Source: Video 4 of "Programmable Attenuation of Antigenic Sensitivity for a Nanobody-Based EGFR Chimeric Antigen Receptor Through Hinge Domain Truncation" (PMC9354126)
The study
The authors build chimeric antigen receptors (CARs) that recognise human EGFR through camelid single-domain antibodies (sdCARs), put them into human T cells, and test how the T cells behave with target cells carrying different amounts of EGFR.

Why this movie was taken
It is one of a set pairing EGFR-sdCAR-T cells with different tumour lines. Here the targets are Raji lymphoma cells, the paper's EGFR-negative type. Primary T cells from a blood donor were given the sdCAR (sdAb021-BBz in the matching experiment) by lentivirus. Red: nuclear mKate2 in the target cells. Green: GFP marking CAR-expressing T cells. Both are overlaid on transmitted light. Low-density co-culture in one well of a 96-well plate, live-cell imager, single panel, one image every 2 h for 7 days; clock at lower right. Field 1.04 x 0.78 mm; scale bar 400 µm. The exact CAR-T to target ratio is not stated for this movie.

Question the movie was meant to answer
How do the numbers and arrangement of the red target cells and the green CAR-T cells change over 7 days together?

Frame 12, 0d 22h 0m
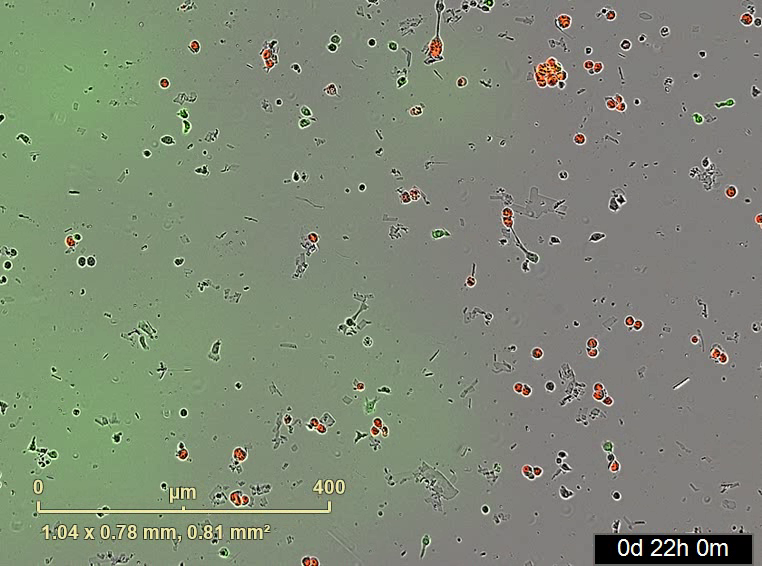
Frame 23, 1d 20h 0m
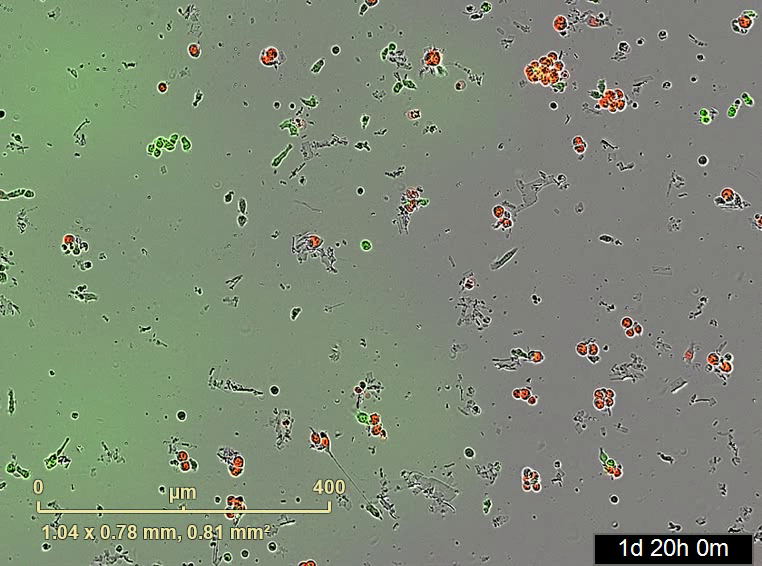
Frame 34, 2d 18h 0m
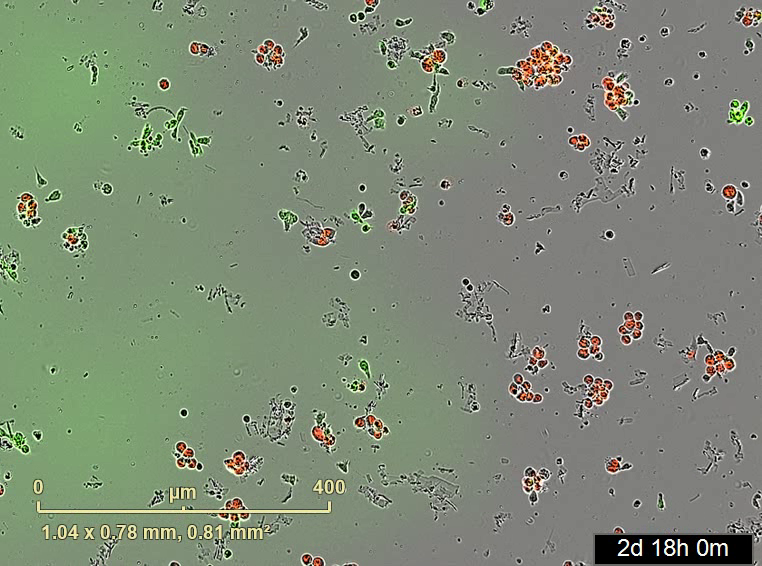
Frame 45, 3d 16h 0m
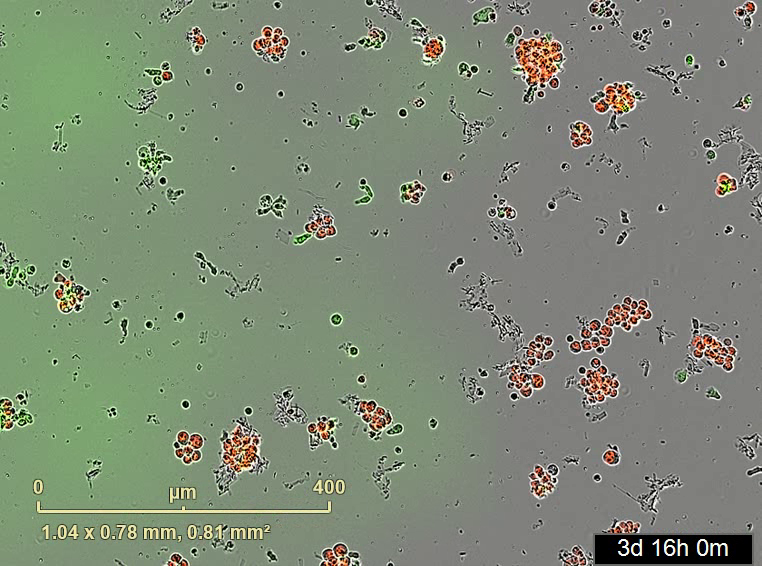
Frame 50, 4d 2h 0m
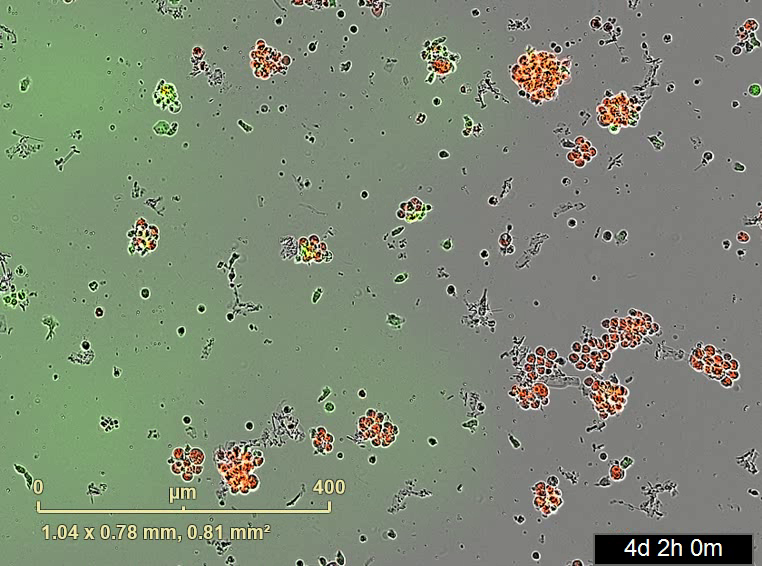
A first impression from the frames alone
A Raji cell stays single and enlarges for days while ringed by CAR-T and unlabelled cells, then appears bare beside the largest clump and lyses hours later. Seen: a Raji cell occupies nearly the same place from about the first hours to 5d 20h without becoming a clone. GFP-positive and unlabelled cells ring it for much of that time, and its mKate2 stays bright. At 5d 22h the cluster is gone and a very large bare Raji cell sits about 80 µm away; a swollen cell at that site is pale at 6d 4h and a ghost by 6d 6h. Inference: the identity across the 2 h jump is probable only. Candidates are slow, cumulative damage without EGFR, a cytostatic hold, or a polyploid cell that failed on its own. It already looks fairly large early, so enlargement may precede the ring.

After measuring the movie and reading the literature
Oversized lymphoma cell divides, then apparently rejoins
One lymphoma cell, already oversized before T cells gathered around it, divided once, its two daughters appeared to rejoin about a day later into one larger cell, and a giant cell that is probably the same one later lysed; whether the T cells had any part in this cannot be tested here.

What cannot be settled comes first: there is no Raji-alone or mock-T-cell Raji movie, no membrane, DNA or death label, and one image per 2 h. The cause of this cell's fate is untested, and the sequence below is one cell.

The first reader picked out a real, unusual cell but missed that it divided. A large red Raji cell sits in the upper middle until frame 71, ringed by GFP+ and unlabelled cells for days. Between frames 28 and 29 it divided. Two bodies with T cells around and between them persist to frame 40; from frame 41 there is one larger body for about 60 h. Each daughter carried 4.9k-8.2k red units, the single body 11.4k-17.6k in 10 of 10 frames at 41-50, so it is not one daughter alone. Against this, red dipped 19% at frame 41, the signal can be split at frames 43 and 51, and the values scatter. A failed division with daughters rejoining is the simplest reading, about 70%; two sisters in tight contact remain possible.

The cell was already the largest or second largest of 26-34 Raji objects at frames 2-7. Single T cells touch it from about frame 14, clear GFP+ cells from frame 21, and the ring follows. Oversize therefore preceded the ring, though later growth happened within it.

The end is probable only: the ringed cell vanishes between frames 71 and 72, a bare giant appears 81 µm away, leaves the frame in part, and a pale swollen cell at the clump edge collapses by frame 76.

Comparison cells weaken, without excluding, a T-cell cause. A lower-right Raji grew from 15 to 29 µm and survived, mostly out of contact but after early GFP+ contact. Swollen ghosts without a visible ring occur at three sites. A Ramos giant burst without a ring, but had brief contacts. None is proven contact-free.

The paper plots Raji counts and CAR-T area only. Raji grow, but less with CAR-T than with untransduced cells, and CAR-T area rises somewhat with Raji, which leaves room for weak alloreactivity; CD69 stays near no-target level. Giant cells are not mentioned. Sisters rejoining through a residual bridge is documented in Hodgkin lines, 3.2% of KMH2 divisions (also). What is left as new is one apparent case in Raji beside T cells. Minute-scale imaging of Raji alone, with mock T cells and with CAR-T, using membrane and midbody labels, would decide.

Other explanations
1) Slow damage by CAR-T or alloreactive T cells: about 25%. For: ring of days; GFP near A strongest in frames 64-71, just before the end; Figure 1H shows CAR-T green area rising with Raji to about 20 (thousand um2), more than with Ramos (about 6), and Figure 1G shows Raji at about 10-fold with CAR-T against about 15-fold with untransduced T cells at the end. Against: A divided and grew in contact; lysis is seen only when bare; Supplementary Figure 2D shows CD69 with Raji close to no-target level. Donor is unmatched to Raji (inference).
2) T-cell cytostatic hold: about 15%. For: A and B, 2 of 2 giants followed in detail outside clones, both had T-cell contact and made no clone. Against: A did enter division; the largest clump grew with green cells attached.
3) One daughter died or left and the other regrew: about 15%. For: red dips 19% at frame 41 and pale pink cells appear in the ring at 46-48. Against: red did not halve.
4) Two daughters remained separate in tight contact or stacked: about 12%. For: split signal at frames 43 and 51. Against: one outline thereafter.
5) Unrelated neighbour rather than daughter: about 5%. No approaching red cell before frame 29.
6) Bare cell of frame 72 is not A: about 20%. For: 81 um jump, larger, oval. Against: A and ring vanish in that frame and no giant was at the clump edge before.
7) Drift, splice or bleaching: under 3%; the only large shift is 60 px between frames 1 and 2.
Rivals 1-2 concern cause and 3-5 the pairing, so they are not one sum.

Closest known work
Nearest, opened: PMC4416800. Live imaging of Hodgkin lines; 3.2% of 250 dividing KMH2 cells completed furrowing, stayed joined by a thin bridge and regressed to a binucleate cell; large cells multiply slowly. Same: B-lineage tumour, daughters look separate and then become one. Differs, and left as new: Raji, a cell already oversized, rejoining about 24 h after division, T cells present; one case, bridge not visible. That paper also warns that under 1% of sisters only seem to fuse, which applies here.
PMC5432067 (opened in passages): states giant Hodgkin cells arise by incomplete cytokinesis and re-fusion of tethered sisters, and that some have one huge nucleus without re-fusion.
PMC3870723 (original re-fusion report; tried, not in the open collection).
PMC8410835 (opened in passages): sublethal T-cell hits add up in solid tumour cells; killing of B lymphoma is described as yes/no. Targets there carry antigen.
PMC5537656 (search opening only): EBV LMP1 raises Reed-Sternberg cell numbers; untested link to Raji.

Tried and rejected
First claim that the Ramos giant was unringed and contact-free: narrowed, since close-ups show brief GFP+ and dark-cell contact. First claim that T cells reach A only from frame 21: corrected to about frame 14 for unlabelled or faint cells. Halo-based diameter fails on A once it is ringed (and in frames 2-9), so red area and integrated red were used; it works on isolated cells (population median 16.4 um, cell B 15 to 29 um). Integrated red of the frame-72 cell was rejected because the circle overlaps the clump. Late population areas are contaminated by debris. GFP pixel count near A misses unlabelled and dim T cells. Whole-field views were made to count giants, but cells inside clumps cannot be separated, so no frequency of giants, lysis or rejoining is given. Literature searches for Raji giant-cell time-lapse and T-cell-caused cytokinesis failure gave no match.

